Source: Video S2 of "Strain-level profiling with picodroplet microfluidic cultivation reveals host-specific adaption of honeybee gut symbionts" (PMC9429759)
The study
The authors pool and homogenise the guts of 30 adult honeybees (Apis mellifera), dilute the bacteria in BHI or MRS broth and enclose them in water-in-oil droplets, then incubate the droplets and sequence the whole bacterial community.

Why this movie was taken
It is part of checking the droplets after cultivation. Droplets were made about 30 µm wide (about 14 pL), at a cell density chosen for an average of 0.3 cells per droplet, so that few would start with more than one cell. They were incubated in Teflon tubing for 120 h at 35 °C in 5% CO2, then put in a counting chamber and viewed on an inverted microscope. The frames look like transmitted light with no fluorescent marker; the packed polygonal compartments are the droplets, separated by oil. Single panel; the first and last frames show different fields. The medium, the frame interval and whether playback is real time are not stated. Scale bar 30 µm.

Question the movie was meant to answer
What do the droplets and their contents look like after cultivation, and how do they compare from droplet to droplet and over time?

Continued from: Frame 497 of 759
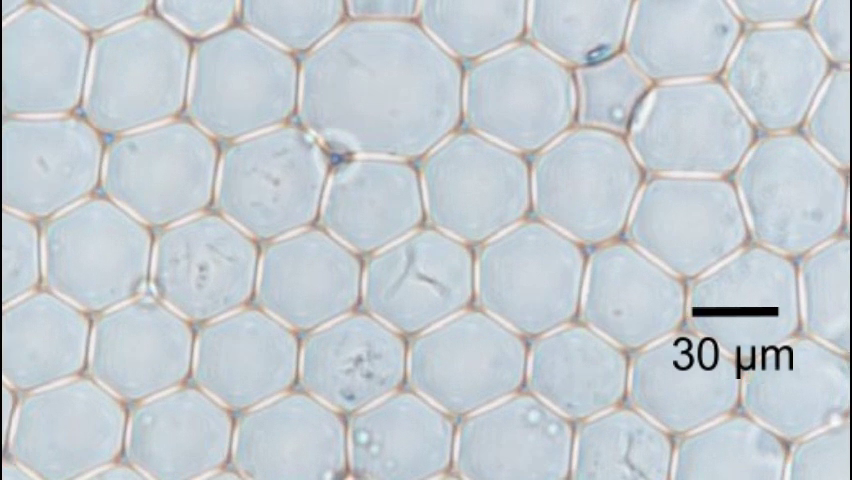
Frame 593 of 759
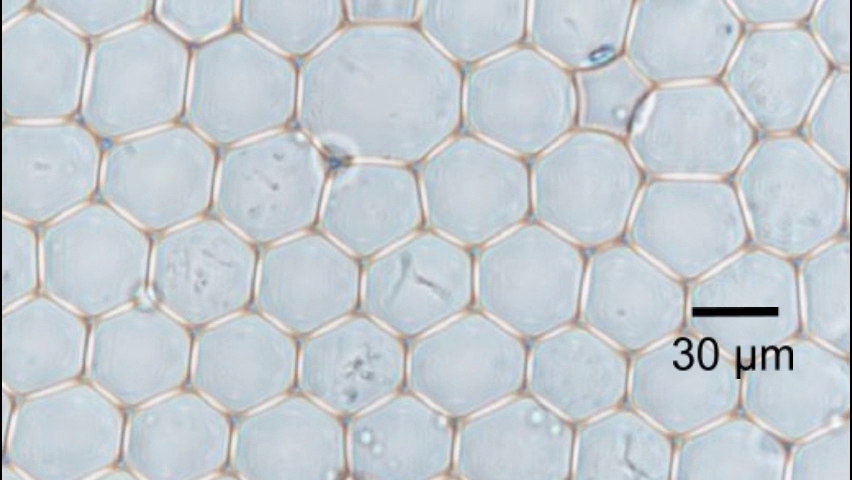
The bacteria are still only turning, flexing and moving through focus: none swims across its droplet or crosses an oil film, and no division is visible. In the droplet with the long bodies, the bent one drifts to within about 2 µm of the darker body's end, then straightens and draws back to nearly 3 µm. Its far end thickens and darkens while the body looks shorter, as it would if that end were tipping along the line of sight. Two flexible filaments or chains lying close together explain this better than a branched cell.

In the mesh droplet, the slanted row persists and sharpens late while the dark specks beside it stay together, again favouring joined cells. In its short-particle neighbour, a thin line trails from the darkest speck throughout, and the speck itself becomes sharper. This could be a rod or short chain with one end tipped toward the viewer; growth is not needed to explain it.

The main part of the clump keeps its arrangement and moves with its walls. A separate round body beside it does not keep pace, and the walls slide about 1.7 µm past it. Like the dark particle earlier, it may be resting on the chamber surface. None of the droplets merges, so the cultures remain distinct.

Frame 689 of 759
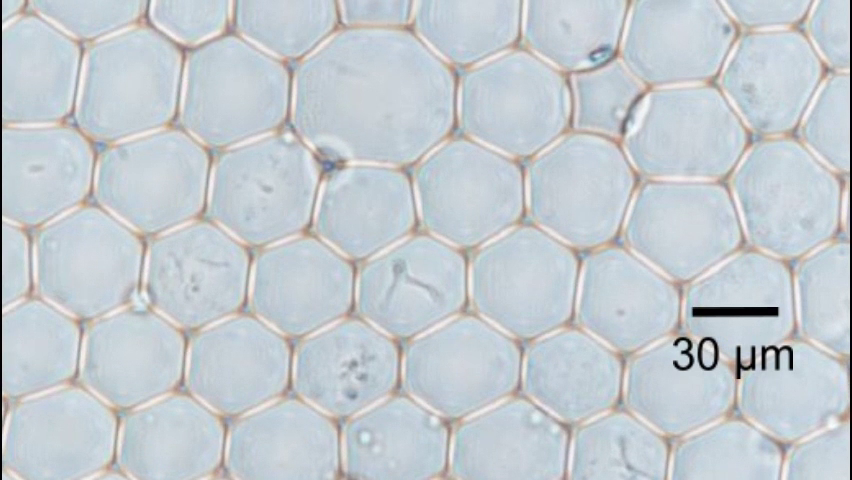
The bacteria continue to bend, tilt and drift passively. None swims across its droplet, divides visibly or crosses an oil film. In the droplet with the long bodies, the two swing together at one end until only about a micrometre separates them, forming a V with a dark knob at its tip. The knob is the end of the fainter body, which had already begun to thicken, and it fits an end tipping toward the viewer, though a swollen cell end is possible. Flexible filaments or chains could meet this way by thermal motion, but their staying close makes a hinge less unlikely than I implied: they could be two parts of one sharply bent chain. The darker body's visible length rises from about 15 to 17 µm, probably as its ends level into focus; without a known frame interval, slow elongation cannot be excluded.

In the mesh droplet, the slanted row levels into a continuous thin line about 11 µm long, further favouring joined cells or a filament. Next door, the line beside the darkest speck becomes shorter and broader, as a tilting rod would. The clump's main part reshuffles only slightly and moves with its walls, which slide a further 2.3 µm past the round body beside it.

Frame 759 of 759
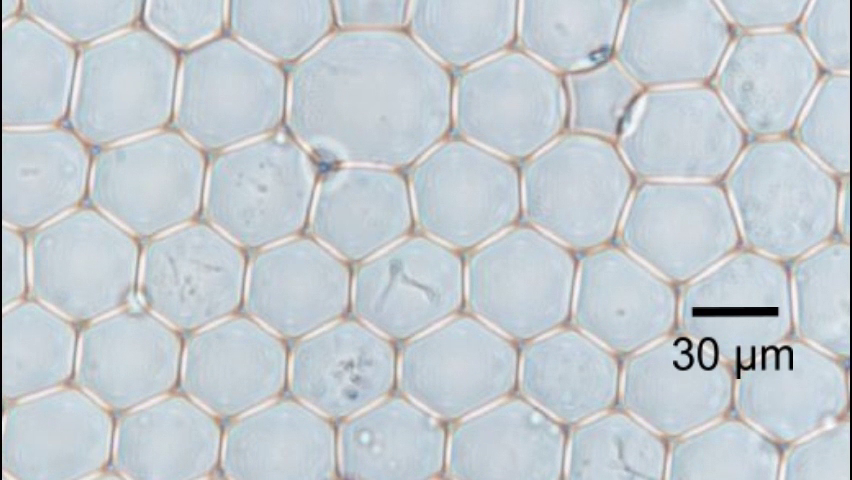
The bacteria keep tilting and flexing passively to the end: none swims across its droplet or crosses an oil film, and there is no clear division. The two long bodies stay together as a V throughout, with their ends about a micrometre apart or touching, while the dark knob at its tip becomes less distinct and one arm shows more clearly. A tilted or overlapping end coming level explains this better than a swollen cell end. Their lasting closeness makes one sharply bent chain more plausible, though two filaments sticking at their ends would look the same.

In the mesh droplet, the 11 µm line persists, and a second, steeper line that was faint before sharpens across from it, while the dark specks between them stay. Chains or filaments levelling into focus would do this without growth. Next door, the line beside the darkest speck grows fainter, as a tilting rod would. The round body beside the clump again stays behind as its walls slide about 1.5 µm past it, and the clump itself does not.

The droplets stay separate, and the contrast between sparse, filamentous and clumped cultures persists. The movie therefore shows the varied outcomes of earlier growth, not growth itself, and form alone cannot identify the bacteria.

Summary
Each droplet is a sealed broth culture, mostly started by no cell or one cell, so whatever grows there uses its own nutrients and meets no competitor from next door. After 120 h most droplets look empty (frame 1). A minority hold bacteria in different forms: a lone rod, scattered short particles, or a loose mesh of thin rods or chains. Up to frame 371 the cells only turned, tilted and drifted by a few micrometres. The small rod below the dark particle swung through more than 100° (frames 77–223) within about a micrometre of its place; the lone rod tilted to about 40° (frame 327) and partly back, as passive thermal motion would allow. The droplet sheet crept unevenly, and the dark particle's droplet slid about 4.5 µm past it by frame 371, while cells moved with their droplets.

Blank frames then separate two clips. The second, from frame 381, shows a field about 155 µm along the same sheet, with long bodies, a wavy thread and a loose clump. From frames 381 to 759 the two long bodies approached, parted slightly (frame 593) and then formed a V with ends about a micrometre apart (frame 689 onward). No swimming, clear division, droplet merging or escape was seen. The file holds each picture for about 16 frames in the first clip and 6–8 in the second, and the true interval is unknown, so these events cannot be given in seconds.

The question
The movie answers partly. It clearly shows that droplets differ: most look clear, while others hold sparse rods or specks (frames 1–371), a mesh, a clump or long bodies (frames 381–759). Neighbours keep these differences throughout, which fits separate lineages, probably clonal.

Over time, cells only shift, tilt and flex, and cell-bearing droplets stay intact. Changes in visible bodies are better explained by focus than by growth, and the cut before frame 381 changes the field, not the cultures. The movie therefore shows outcomes of earlier growth. It cannot show growth rate, viability or species, and clear droplets could hide tiny or out-of-focus cells.

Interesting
1. *Small but crowded cultures.* In 14 pL, one founder already amounts to about 7 × 10⁷ cells/mL, and a typical dense broth of 10⁹ cells/mL would be only about 14 cells. The mesh and clump, with perhaps one to a few dozen bodies, may therefore be full-grown cultures after four or five doublings, whereas the lone rod may never have divided. I am fairly sure of the arithmetic, but not of the counts, since cells lie out of focus. Time-lapse from loading, with live/dead stain and focal stacks, would show when each lineage stopped.

2. *Long, flexible bodies.* At about 13–17 and 20–22 µm they exceed the 2–9 µm rods described for several honeybee lactobacilli (PMC4156108). The V could be one bent chain, two filaments lying end to end, or, less likely, a branched cell. Incomplete separation after division or stress-induced filamentation could produce such lengths. My confidence is low. Membrane and DNA stains with focal stacks would show septa and joins.

3. *Clumped beside dispersed cultures.* The main clump reshuffles but stays together and moves with its droplet from frame 381 to the end, suggesting loose cell-to-cell adhesion, which could matter for gut colonisation. A round body beside it lags behind the sliding walls by more than 7 µm, so it is not part of the clump and may be settled debris. I am moderately sure the clump coheres. Gentle flow, enzymes against matrix polymers, and sequencing of single picked droplets would test this.

